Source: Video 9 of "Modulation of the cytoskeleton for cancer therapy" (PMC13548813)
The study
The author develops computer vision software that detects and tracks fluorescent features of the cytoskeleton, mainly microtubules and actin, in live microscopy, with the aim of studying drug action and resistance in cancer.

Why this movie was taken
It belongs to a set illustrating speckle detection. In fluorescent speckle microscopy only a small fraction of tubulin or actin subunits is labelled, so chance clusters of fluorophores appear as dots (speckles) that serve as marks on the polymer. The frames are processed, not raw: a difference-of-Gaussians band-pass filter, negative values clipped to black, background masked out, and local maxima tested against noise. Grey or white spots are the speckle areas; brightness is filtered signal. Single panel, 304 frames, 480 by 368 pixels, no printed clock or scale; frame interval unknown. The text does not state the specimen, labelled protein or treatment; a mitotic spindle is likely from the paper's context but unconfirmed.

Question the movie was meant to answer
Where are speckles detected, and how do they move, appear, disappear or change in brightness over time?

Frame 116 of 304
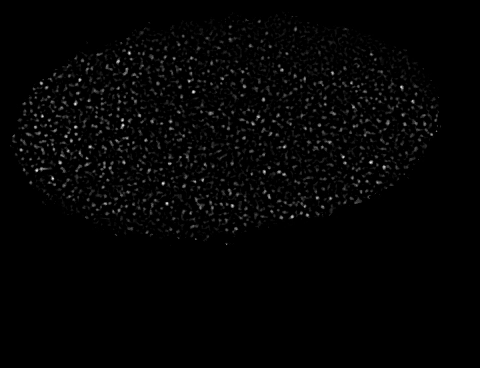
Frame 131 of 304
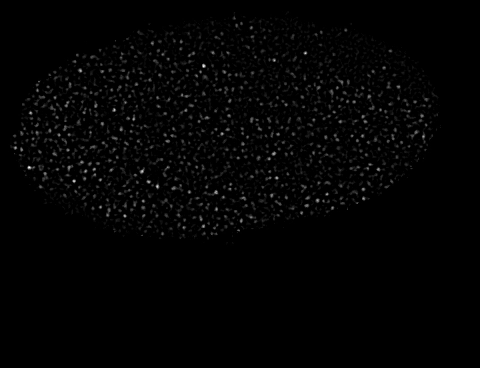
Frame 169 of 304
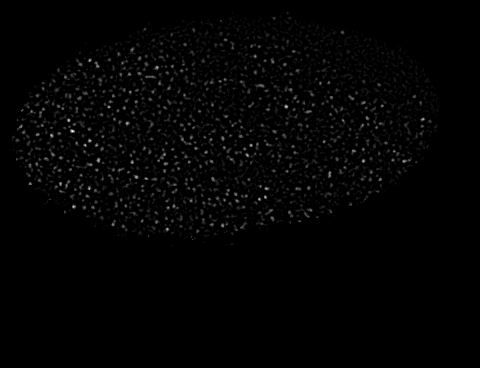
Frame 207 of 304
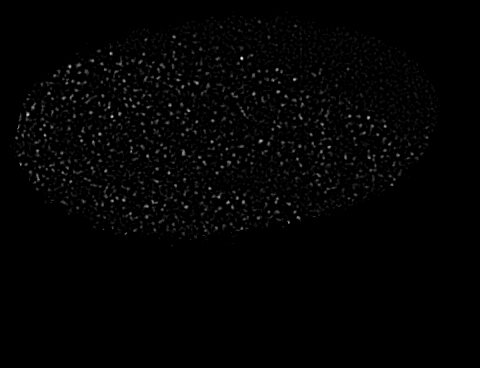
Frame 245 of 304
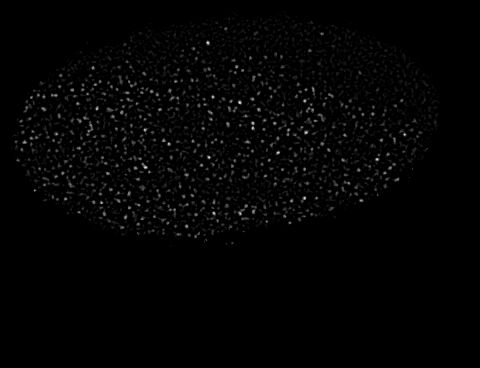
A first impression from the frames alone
Poleward flow keeps its pace after the array stops lengthening. The notes give outward flow of about 0.1% of the masked length per frame in each half through to frame 304, whereas most of the roughly 15% lengthening happens before frame 116. If both hold, sliding and lattice loss are out of balance early and come into balance later, without the flow changing speed. The simplest reading is that removal near minus ends rises to match a constant sliding rate, so length would be set at the ends and not by the motor. In spindles studied elsewhere, flux and length can be uncoupled by altering minus-end depolymerization. An out-of-plane tilt or tips leaving the mask could mimic the plateau, so the link is unproven.

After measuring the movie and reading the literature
Spindle stops lengthening; inner flow keeps going
In the one spindle that could be followed through both phases, the filaments near its middle kept sliding apart at about the same speed after it stopped lengthening, while those near its ends slowed down, so the plateau is not caused by a halt in sliding, but its cause was not tested.

What the claim lacks comes first. It rests on one spindle, with no clock, no pole marker, no z-stack and no perturbation. The cause of the plateau was therefore not tested.

The spindle stops lengthening while the filaments in its inner half keep sliding apart. Video S9 cannot show this, because a fixed mask cuts the spindle off. Video S8 is the same recording without the mask, and sampled frames match one to one.

In S8 the spindle grows from 420 pixels at frame 2 to 477 at frame 117 and settles near 489. The fitted stop is at frame 138, and is gradual. In windows at a fixed distance from the centre, half-relative flow is 0.513 pixels per frame before frame 117 and 0.510 after frame 150, with a dip to 0.482 between. The tracker recovered known shifts within 2% and found nothing in shuffled frames.

Those windows flatter the claim, since they lie closer to the middle as the spindle grows. Placed at fixed fractions of the half-length, flow at 0.35 falls only about 4%, but at 0.65 it falls 9-20% and at 0.9, near the tip, 25-50%. So the first reader's statement holds for the inner half and fails near the ends.

The tips slow more than the material beside them: flow relative to the tip, 20 pixels inside it, rises from 0.06 to 0.23 pixels per frame. Roughly 70% of the tip slowing at 0.9 is this widening gap and 30% is slower flow. The gap implies more net loss, but by arithmetic; it does not show that minus-end depolymerization is regulated. A limit on nucleation, known in frog egg extract (PMC5814149), fits as well, since width and area level off together.

Flattening under the coverslip predicts sideways spreading of speckles. They converge instead, apart from one middle window, and an injected spread was detected. Tilt is less firmly excluded: a 13% foreshortening would match the slowing at mid-half, though not the steady innermost flow.

A second spindle, in Video S6, flows at nearly steady length, but it has no growth phase. Flow at steady length is thus 2 of 2; the transition is 1 of 1.

The source passages read give no such measurement, and no figures could be opened. Balance of sliding and loss is established (PMC3080273), and a model already has length set with little effect on flux (PMC12478053). This is a modest new example of known behaviour.

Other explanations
1. Size limited by nucleation or polymer mass. For: width and area level off at about the same time as length (area 59,000 to about 71,000 px). Not separable from pole-side loss here. About 40%.

2. Out-of-plane tilt. Hiding continued growth to about 560 px needs a 13% foreshortening, so flow would fall from 0.51 to about 0.45. In fixed windows the last seven bins stay at 0.50-0.53, which is against it. But at 0.50-0.65 of half-length flow does fall 6-20%, of the right size; inner flow at 0.35 falls only 4%, which uniform foreshortening would not give. Weakened, not excluded. About 15%.

3. Flattening under the coverslip as the source of the early growth. For: width rises 176 to about 200 px. Test run: flattening should spread speckles sideways at about +12 (x1e-4 per frame) in frames 51-140. Seen: -2.8±2.0 (51-95) and -13.6±0.3 (96-140), convergence. An injected spread of +13.3 was read as +11 to +12. One window, the middle at 51-95, gave +7.3, and convergence toward poles could mask some spread. About 10%.

4. Bleaching or threshold drift. Integrated signal falls 7.3 to 5.0. Three relative contours and the kymograph edges all level off, but the last 40 frames are unsafe. About 10%.

5. Mask clipping: real in S9, excluded in S8. Under 2%.

6. Changed frame interval exactly hiding a flow change: cannot be excluded. About 5%.

Percentages overlap; several can contribute.

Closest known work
Nearest opened: PMC12478053, a model in which metaphase length becomes steady when sliding, plus-end growth and minus-end loss are equal; more kinesin-13 shortens the spindle while its parameters barely alter kinetochore-fibre flux. Same: length settles through loss with little change of flux. Differs: simulation; it also has flux scaling with length in small cells. Left as new: one measured time course, with flow slowing near the tips as growth ends.

PMC3080273 (opened): Drosophila; steady length before anaphase B by balance of sliding and kinesin-13 depolymerization, elongation when flux is suppressed. Same balance; differs in that flux itself changes with elongation.

PMC5814149 (opened): Xenopus extract spindle size set by autocatalytic nucleation limited by distance from chromosomes; supports rival 1.

PMC10284841 (opened): extract spindles assembled from chromosomes; no flux-versus-length time course in passages read.

Not opened: Gaetz and Kapoor 2004 (a PMC id recalled from memory was unavailable), Mitchison 2004 and 2005, Burbank 2007, Yang 2008. From memory these cover flux with changing length, and slower flux near poles; they probably reduce the novelty further.

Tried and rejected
Length from S9: the mask is constant. Single-half speeds: they wander 0.1-0.2 px/frame with centring. Sharp break at 116: fit gives 138. My first reading that flow is unchanged everywhere: rejected when windows were placed at fixed fractions of half-length. Flattening as the main source of growth: sideways spreading not found. S6 as a replicate of the transition: no growth phase; its late rise from 3.0 to 3.9 px/frame, against a constant flow, rests on integer-pixel peaks with falling correlation.

